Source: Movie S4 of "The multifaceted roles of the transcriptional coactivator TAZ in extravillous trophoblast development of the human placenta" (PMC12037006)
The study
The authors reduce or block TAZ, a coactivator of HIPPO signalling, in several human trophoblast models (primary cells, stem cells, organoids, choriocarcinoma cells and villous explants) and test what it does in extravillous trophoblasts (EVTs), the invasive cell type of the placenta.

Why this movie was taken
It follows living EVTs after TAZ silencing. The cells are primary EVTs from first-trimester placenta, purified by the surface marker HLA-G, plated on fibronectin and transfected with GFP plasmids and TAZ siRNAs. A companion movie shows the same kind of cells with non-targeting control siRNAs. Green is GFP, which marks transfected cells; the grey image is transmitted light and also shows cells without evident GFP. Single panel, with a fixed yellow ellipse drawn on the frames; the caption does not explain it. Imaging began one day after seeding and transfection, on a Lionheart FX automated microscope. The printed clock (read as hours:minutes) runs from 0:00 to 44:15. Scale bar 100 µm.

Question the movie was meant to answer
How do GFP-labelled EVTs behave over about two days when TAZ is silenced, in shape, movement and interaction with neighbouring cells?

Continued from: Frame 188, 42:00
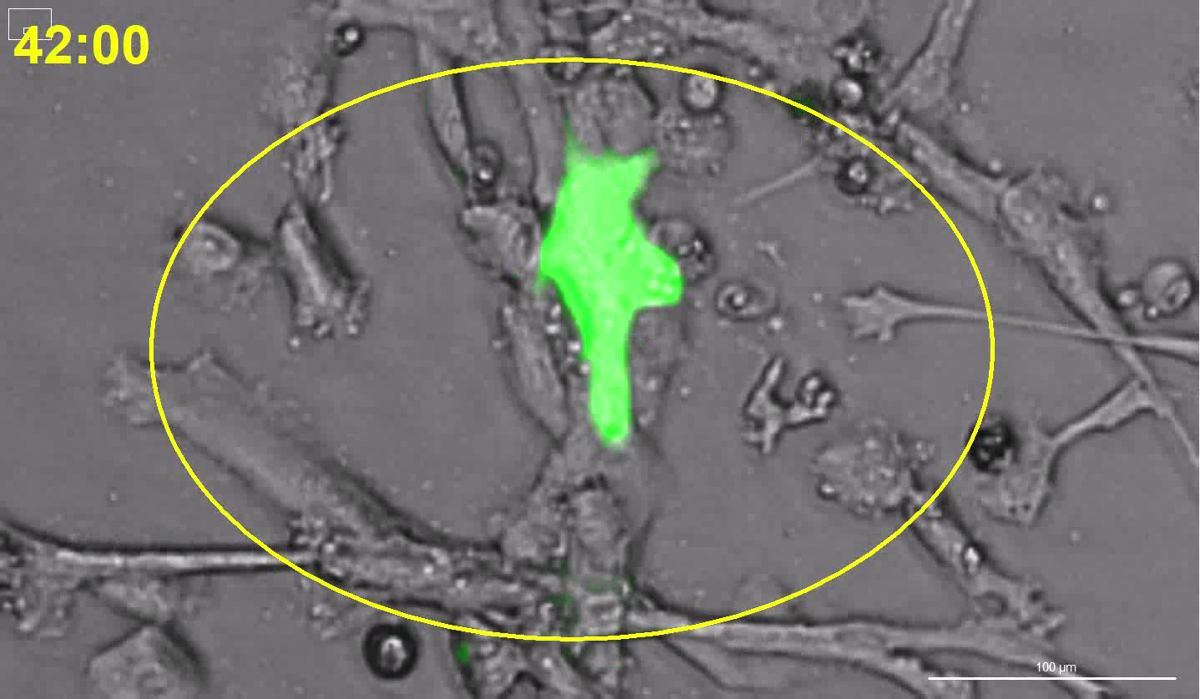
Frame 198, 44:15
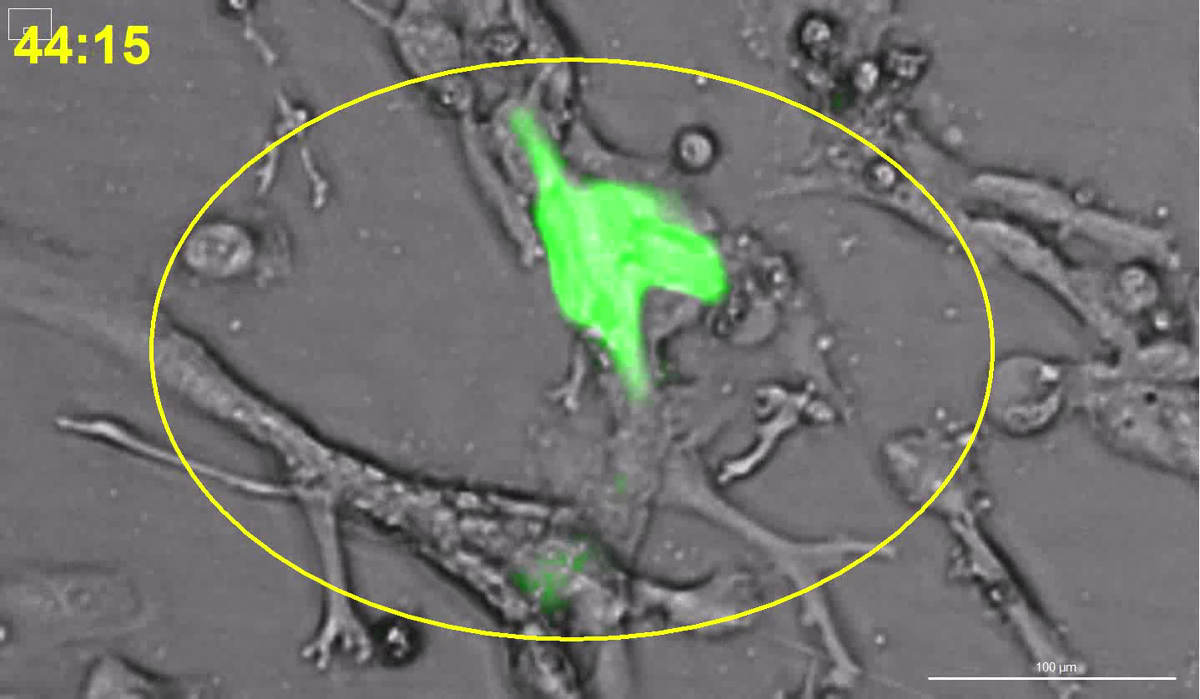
The brightest GFP-positive EVT releases its lower leg, which had followed the cell column, and extends elsewhere. By 42:45 the leg thins to a point about 10 µm further on; by 43:30 it has shortened by roughly 35 µm, leaving a GFP-filled spot near its old tip that is smaller and dimmer by 44:15. Myosin tension probably tore cytoplasm from a persistent adhesion. The opposite spike thickens into an arm along elongated neighbours, and the side lobe advances about 18 µm, yet the body barely travels.

Seams now outline this lobe, where the third EVT disappeared, favouring overlap over fusion, although folds could look alike.

Neighbours without evident GFP build a thick cord below. Its weak puncta cannot come from this leg tip, because cells there already showed such signal at 39:45; autofluorescence, low GFP or earlier debris remain possible. The collapsed cell extends a long strip again, so it is probably alive.

Overall, this EVT remains adherent, constantly remodelling and only intermittently directional. Attributing that to TAZ loss requires comparison with the control and measured silencing.

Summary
Extravillous trophoblasts (EVTs) move by actin-driven protrusion, integrin grip on matrix, and myosin-driven rear retraction. The movie shows shapes; these molecular steps are inferred. The brightest GFP-positive EVT is rounded at 0:00 and spread by 6:00, so it can adhere. It remodels almost in place until 18:00. It then doubles its spread area within 45 minutes and advances about 60 µm by 21:00, clearing its tail. It next stretches at both ends (24:00, area about 3,500 µm²), reverses (25:30) and loses that new front (29:15). From 30:45 onward several fronts compete. It ends about 100 µm from its start, but most of that distance was covered by 21:00.

A second GFP-positive EVT rounds, re-spreads and is lost from view by 16:30. The third stays compact for much of the movie, meets the brightest cell at 24:00, is linked to it by a thin thread from 27:45 to about 36:00, touches it again by 39:00 and appears to overlap it by 44:15. A fourth, small and round, blebs at 3:00 and abruptly loses its GFP between 5:15 and 6:00, so it probably dies by membrane rupture. Neighbours without evident GFP change from a sparse, mixed population into elongated, often aligned cells and a thick cord.

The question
The movie answers partly. GFP-positive EVTs remain dynamic: they spread, ruffle, contract and extend arms. Directed migration is possible (18:00–21:00) but brief; later remodelling gives little net travel (24:00–44:15). They repeatedly contact each other and neighbours (24:00, 30:45, 39:00, 44:15), without proven fusion, and one probably dies. Many cells without evident GFP rearrange faster, but siRNA may have entered them and their identity is unverified.

The companion control shows much the same repertoire. GFP-positive EVTs there also stay compact for many hours, then elongate and touch one another, one breaks into fragments, and surrounding cells form columns and clusters. Control cells that could be followed for 37 hours or more mostly end roughly 40–190 µm from their start, allowing for linking errors, a range that includes the brightest cell here (about 100 µm) and the third (about 50 µm between 6:00 and 37:30). The brightest cell's spread area exceeds any control GFP outline (largest about 2,100 µm²), but this is one cell and the movies differ in magnification and display. No effect of TAZ loss can therefore be read from these few cells; it needs many tracked cells and TAZ measurements.

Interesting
1. The two GFP-positive EVTs keep a thin link through separation and approach (27:45–36:00), then join. It may be a retraction fibre, a tether or a cytoplasmic bridge. I am confident of the link, unsure of its nature. Membrane dyes, two-colour labelling and photobleaching would test continuity and fusion.

2. The brightest EVT leaves GFP-filled pieces behind. A spot about 5 µm across, left when its second strand broke, stays bright on the granular neighbour until at least 39:45 and changes position, so it is probably carried or engulfed; another is shed at 43:30. In other cells, 1–3 µm migrasomes formed on retraction fibres can be taken up by recipient cells (PMC10718147); this spot looks larger. The weak puncta in the cord are a separate matter, since they appear by 39:45, before the later fragment was shed. Confidence in shedding is high, in uptake low to moderate. Membrane and lysosome markers with confocal imaging would test transfer.

3. Surrounding cells form columns and a cord, and the EVT's leg follows one column (39:00–41:15). This may reflect contact guidance, matrix remodelling or elongated stromal contaminants. Columns and clusters also form in the control, so alignment itself does not depend on silencing. Confidence in alignment is high, in guidance low to moderate. Patterned fibronectin, with HLA-G and vimentin staining, would separate these.

